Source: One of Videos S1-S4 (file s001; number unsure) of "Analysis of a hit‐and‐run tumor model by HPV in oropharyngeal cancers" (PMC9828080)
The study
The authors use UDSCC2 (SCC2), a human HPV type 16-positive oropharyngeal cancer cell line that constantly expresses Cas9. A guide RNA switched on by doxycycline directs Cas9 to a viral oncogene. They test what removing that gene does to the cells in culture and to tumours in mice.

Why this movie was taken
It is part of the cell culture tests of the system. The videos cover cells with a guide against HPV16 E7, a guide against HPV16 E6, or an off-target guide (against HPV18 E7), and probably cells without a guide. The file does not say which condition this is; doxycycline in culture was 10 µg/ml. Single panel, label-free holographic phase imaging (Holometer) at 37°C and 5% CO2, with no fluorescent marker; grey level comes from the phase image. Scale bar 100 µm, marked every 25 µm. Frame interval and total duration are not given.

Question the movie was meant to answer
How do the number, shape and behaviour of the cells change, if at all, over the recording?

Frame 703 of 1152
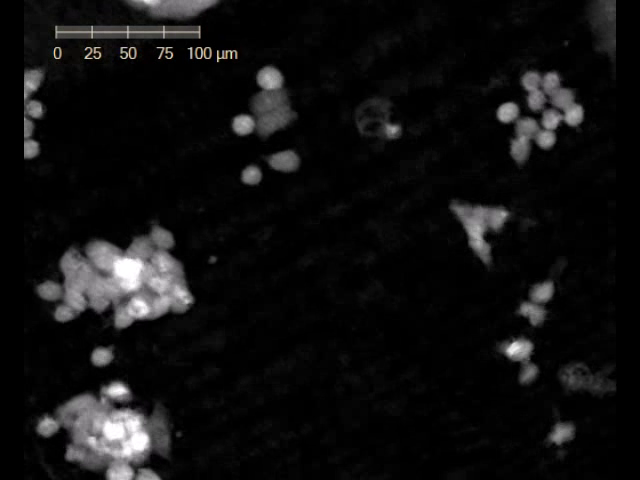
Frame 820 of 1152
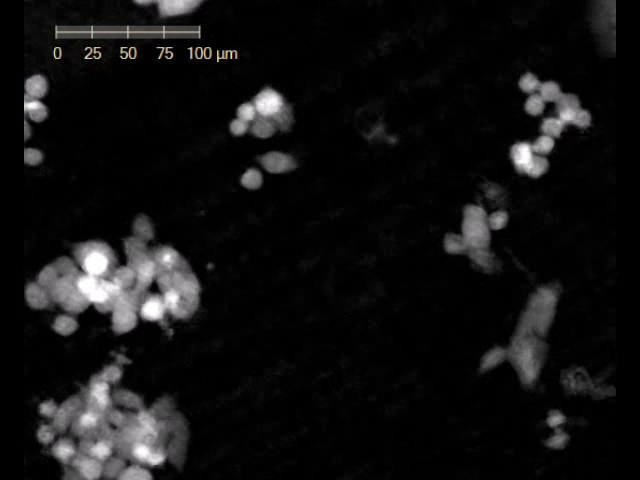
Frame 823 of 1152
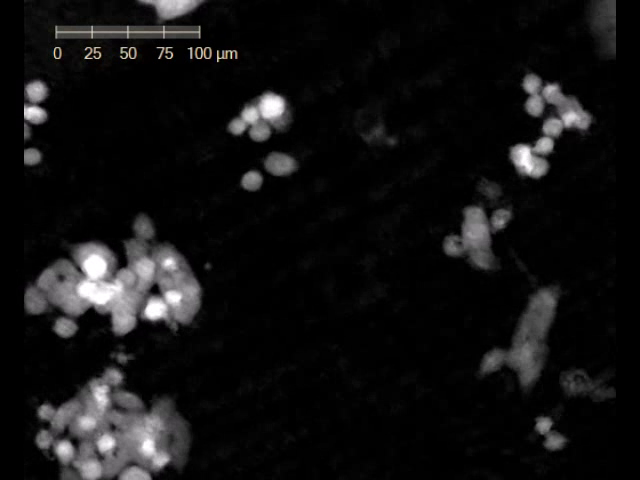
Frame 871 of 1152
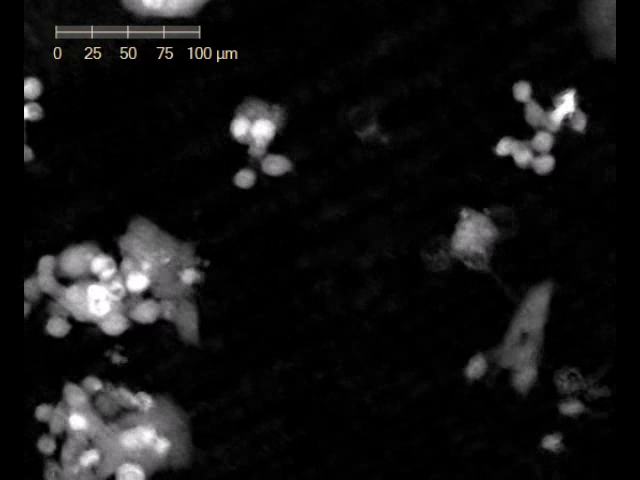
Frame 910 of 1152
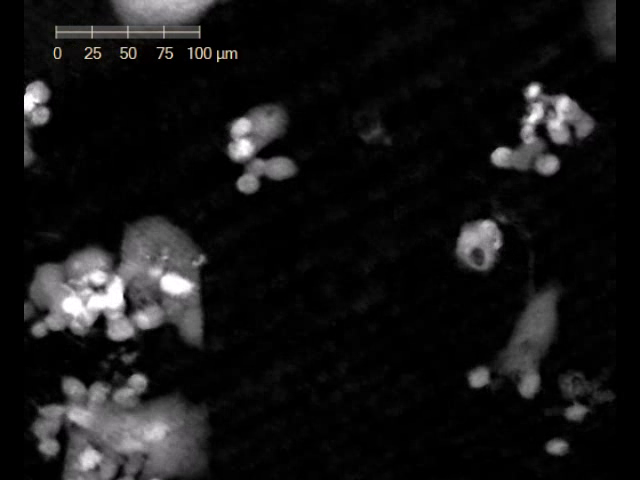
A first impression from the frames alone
One oversized cell persists apparently undivided for at least about 460 frames while its neighbours cycle, then rounds up at the end. An oval, smooth-edged cell can be followed in nearly every view from about 690 (probably earlier) to 1150 at the same flank of the colony. I estimate about 20 x 27 µm early, up to roughly 30 µm across late. By 1141-1150 it is a dense ball about 27 µm wide, against roughly 15-16 µm for ordinary round cells. Other lineages here divide every 215-310 frames. The earlier notes mention only its late rounding. Growth without cleavage could mean endoreplication, mitotic slippage, failed cytokinesis, cell-in-cell growth or arrest with continued growth. From other work, E7 promotes S-phase entry and genome instability, so a polyploid giant cell is plausible with the oncogene intact. Hypertrophic arrest is plausible if a guide is active. The rounding could be an attempted mitosis of a giant cell.

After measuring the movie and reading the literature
One cancer cell grows about fivefold without dividing
In a growing culture of HPV-positive throat cancer cells, one single cell could be followed for about four days with no visible division while its estimated mass rose about fivefold, and it then tightened into a ball in the last few hours.

DNA content, nuclear number and genotype cannot be measured in this movie, so polyploidy, arrest and any role of the viral oncogene are untested. What follows concerns one cell.

A cell on the upper flank of the left colony becomes a giant without visible division, for longer than the first reader thought. On strips sampled every 2 to 8 frames, I could follow its outline from the final ball back to a small spindle cell at about frame 1. If the file spans the stated 96 h of doxycycline, that is nearly four days. A touching neighbour rounds at frames 249-257 and has split by 261 in the same views, so this sampling can detect a division.

The cell grew throughout. Fitted area rose from 235 µm² at frame 151 to 581 µm² at 1091. Integrated grey, a proxy for dry mass if the display is linear, rose about fivefold, doubling about every 455 frames against about 350 for the whole field. Ordinary round cells stayed at 16-20k units, so a changing display does not explain it. Bright neighbours cover part of the cell in four stretches. Its mass never halves across them, although it falls 12% across the last one and has plateaus. In the last 30 frames it contracts into a ball about 25 µm wide, and the movie ends before an outcome.

Several measurements limit the claim. The neighbour reached 39-50k units before dividing, so the tracked cell is oversized only after about frame 520. Two ordinary-sized cells seem to remain undivided for about 400 frames or more without enlarging, so a long wait alone is not special. Other very large bodies exist in this movie, but I could not resolve them into single lineages.

The best reading is a giant cell, possibly polyploid. Arrest with continued growth is a serious rival, because arrested cells also keep growing. An active E7 guide is unlikely: this field's signal rises about ninefold, and only s009 fails to grow. The file order does not give the condition safely.

None of three other movies gave a cleanly tracked repeat; in s009 a large cell forms by an apparent merger of two cells.

The paper uses the movies for killing and growth only. Figure 2 and s008 were not opened; their legends concern tumour mutations and a mouse line. Mass growth during polyploidization and live formation of giant cancer cells are known. What is new is one label-free size history in this line. Nuclear and cell-cycle reporters in many cells would decide between polyploidy and arrest.

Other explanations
1. Hypertrophic arrest (G2-like or senescent-like) without extra DNA replication: about 35%. For: no mitosis seen for about 96 h; G2-arrested cells keep growing. Against, weakly: late rounding and no flat, spread shape. Cannot be separated without a DNA signal.
2. Hidden division or replacement by another cell: about 7%. For: four occluded stretches, and a 12% fall across the last one (80k at 947, 71k at 1027). Against: mass never halves (68k at 807, 69k at 887) and the rim stays visible.
3. Fusion, engulfment or tightly packed cells: about 8%. For: neighbours lie over the outline; an apparent merger occurs in s009. Against: the bright balls come and leave, and the change from about 43k at 505-521 to about 60k at 711 fits the fitted rate.
4. Active E7 guide causing enlargement: about 3-5%. Against: this field proliferates and s009 is the only non-growing movie. An E6 guide cannot be excluded.
5. Display artefact: about 3%. Against: area alone rises about 2.4-fold and ordinary cells stay at 16-20k throughout. Grey linearity is assumed.
6. Final rounding as pre-death or detachment rather than mitosis: about even odds; the movie ends first. Only one ordinary mitosis (about 12 frames) was timed for comparison.

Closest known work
Nearest opened: PMC7355023 (passages). Leukaemia cells made polyploid by Aurora B inhibition grow exponentially over 100-fold in mass, and G2-arrested cells keep a constant growth efficiency. Same: sustained growth in mass without division. Differs: drug-induced, mouse suspension cells, resonator mass.
PMC9957731 (opened, passages): time-lapse of ovarian cancer giant cells forming by endoreplication, endomitosis and failed cytokinesis. Same: giant cells seen live. Differs: nuclear and cycle reporters, another tumour, no mass curve in the passages read.
PMC4160194 (opened, passages): digital holography shows phase volume rising in drug-arrested G2/M L929 cells. Same: method and direction. Differs: drug arrest, population average.
PMC6199859 (search abstract only): staurosporine-induced polyploid giant A549 cells by video time-lapse. PMC8257792 (search abstract only): polyploidy from mitotic slippage in oesophageal adenocarcinoma.
Searches on UD-SCC-2 ploidy and HPV16 E7 with polyploidy returned no single-cell growth record.
Left as new: only one label-free size history of one such cell in this cell line.

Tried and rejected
A polar edge tracker leaked into bright neighbours at several frames and was replaced by constrained ellipse fits. Checked duplicate frames (none), registration jumps (largest near 819-821 and 881-883) and saturation. Checked drift of grey in ordinary cells: medians 16-20k. Rejected: treating the long undivided interval alone as unusual, because two ordinary-sized cells seem to persist about 400 frames or more. Rejected: naming the condition from file order, because it would make the non-growing s009 the off-target control, against the paper. Rejected: counting the second large ball as a replicate, because it could not be traced through overlaps. Withdrawn: a statement on how many times neighbours divide in the same period, which I did not count.

